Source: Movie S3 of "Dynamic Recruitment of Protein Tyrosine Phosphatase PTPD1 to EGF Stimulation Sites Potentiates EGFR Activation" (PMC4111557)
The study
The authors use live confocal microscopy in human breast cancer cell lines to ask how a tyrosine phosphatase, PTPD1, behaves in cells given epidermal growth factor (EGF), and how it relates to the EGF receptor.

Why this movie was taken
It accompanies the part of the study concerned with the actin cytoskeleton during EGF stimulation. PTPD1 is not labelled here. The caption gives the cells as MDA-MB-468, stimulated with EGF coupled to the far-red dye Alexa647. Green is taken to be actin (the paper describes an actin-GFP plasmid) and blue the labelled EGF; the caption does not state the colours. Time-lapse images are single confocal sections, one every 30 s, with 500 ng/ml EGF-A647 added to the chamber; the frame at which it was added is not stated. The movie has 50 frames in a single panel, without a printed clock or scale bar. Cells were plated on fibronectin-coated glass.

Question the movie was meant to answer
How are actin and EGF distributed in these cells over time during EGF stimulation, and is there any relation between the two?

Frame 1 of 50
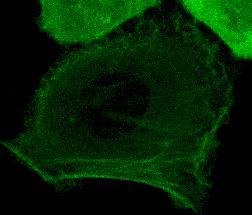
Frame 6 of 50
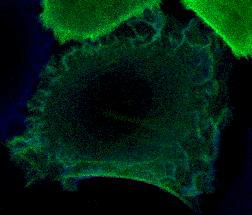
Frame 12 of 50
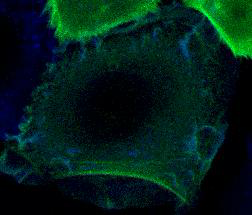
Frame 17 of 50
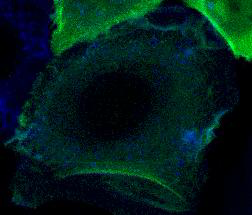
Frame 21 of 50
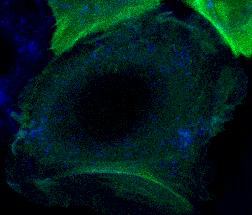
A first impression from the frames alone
Edge actin bundles in one cell have opposite fates after EGF. Seen: in frame 1 the cell has a curved lower cable and straight actin-lined edges at the left corner and lower right. The left-corner bundle frays into ruffles by about frame 6. The lower-right edge becomes a folded, EGF-rich ridge by frames 8-10 and is lost as a distinct bundle by about frame 15. The curved cable outlives a sheet that spreads past it and later withdraws almost to it, though it dims. Established: EGF signalling can promote actin severing and branching, while tension and adhesion can stabilise bundles. Inference: EGF does not dismantle contractile edges uniformly. Tension, adhesion anchorage, position beside the nucleus or low local receptor may protect one bundle, which then sets a limit to retraction. One cell only, and focus changes.

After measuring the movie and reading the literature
One actin cable outlasts two others after EGF
In one breast cancer cell given EGF, an actin cable along the lower edge stays visible for the whole movie (about 24 minutes) while two other edge bundles are lost or remodelled, but why it lasts is untested, and whether the late cable is the original or a rebuilt one cannot be told.

What would settle the cause is missing: z-stacks, myosin, adhesions, an actin movie without EGF and a second cell. Everything here is one cell with three edge bundles, and the two other movies have no actin label.

Seen: before EGF the MDA-MB-468 cell has a gently curved lower cable, a straight left-corner cable and an actin-lined lower-right edge. When EGF appears the border ruffles. The lower cable stays to the last frame (peak 86 at f1, 115 at f8, 86 at f36, 64 at f50). The left line is gone by f18. So 1 of 3 clearly outlasts the movie, as the first reader said.

The contrast is softer than claimed. At f7-f9 a straight line is seen again at the left corner, inside a new sheet, and it beats all five ruffled-margin controls in those three frames, though not at f6 or f10-f17. So the left cable was also overgrown before it went. The lower-right edge is still line-like at f13-f18, but it moves so much that its identity is uncertain.

Retraction is not simply to the cable. In 7 of 11 columns the edge comes back to within 7 px of its frame-1 place, 10-17 px outside the displaced cable; in 4 of 11 it stays further out.

Several measurements went against my own first reading. The lower cable is not wider than the others (5.0 against 5.0 and 5.8 px), so thickness is not an explanation. Two ridges in late frames are no commoner than in frame 1 (3-7 against 7 of 11 columns), so a newly built late cable is not shown; the ridge may have moved in and back. The early sharpening of the cable does not fit plain decay.

Low receptor is not supported: EGF near lower and left bundles is similar at f3 and f5, though higher at the left at f4. Curvature is small and inseparable from length and position. Focus change is a real confounder.

I therefore hold about 50% for ordinary unequal remodelling of unknown cause. The paper prints this cell at three times in Figure S3b without remarking on the bundles. Nearest opened work is PMC3396643, arcs at concave edges after protrusion; what is left as new is one single-cell example after EGF.

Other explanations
(1) Focus or height change sets the apparent loss times. FOR: intensity step at f2-f4, shrinking nuclear profile. AGAINST: the left line is seen again at f7-f9 after the step, with a thin sheet in the same section. About 25% as main cause; likely a contributor.
(2) Curvature or tension protects the lower cable, which then limits retraction (first reader). FOR: it outlasts the other two. AGAINST: only slight curvature in the traced span (arc/chord 1.02); curvature is confounded with length and position; the edge stops 10-17 px outside the f38 cable in 7 of 11 columns and further out in 4. Tension itself is untested. About 20%.
(3) Low local receptor. AGAINST: EGF bands around the lower and left bundles are alike at f3 (22.9, 22.3) and f5 (27.2, 25.0), and higher at the lower cable by f8 (32.6, 20.6). But at f4 the left is higher (28.3 vs 25.7), and the bands include cell interior and perhaps bleed-through. About 5%.
(4) Bleaching: the neighbour keeps its brightness; not enough.

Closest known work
Nearest opened: PMC3396643. After blebbistatin washout lamellipodia protrude, then arcs form along concave edges. Same: actin arc at a concave edge after a protrusive phase. Differs: drug washout, no EGF, no comparison of pre-existing bundles.
PMC4559901 (opened): central and peripheral stress fibres differ (ROCK/myosin IIA, MLCK/myosin IIB). Same: bundles within a cell are not alike. Differs: laser cutting, no EGF.
PMC8391736 (opened): invaginated arcs between adhesions. Same: concave edge cable. Differs: no growth-factor time course.
PMC3830201 (opened): EGF, lamellipodia and cofilin access in B16F10. Differs: no bundle-by-bundle fate.
PMC4714978, PMC10482382: abstracts only, not opened.
What is left as new: a single-cell example of unequal lifetimes among three edge bundles after EGF. Not found in 10 searches of open literature, which is not proof of absence.

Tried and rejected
Thickness as the reason for survival: rejected as unsupported. Late cable as a newly built rim: I first argued this from two ridges at x=130 and x=110; the 11-column count does not exceed frame 1, so it is withdrawn to undecided. Left line at f10: not above ruffle controls. A fixed-position ridge profile suggested loss of the left line at f6-f7; a check and the line search disagree for f7-f9. Single-peak tracking jumped between ridges. First line-search script failed. A row-based test of concave edges in Movie S1 failed; by eye some concave MCF7 edges move less, but actin is unlabelled, so it is not used. Low local EGF: not supported.

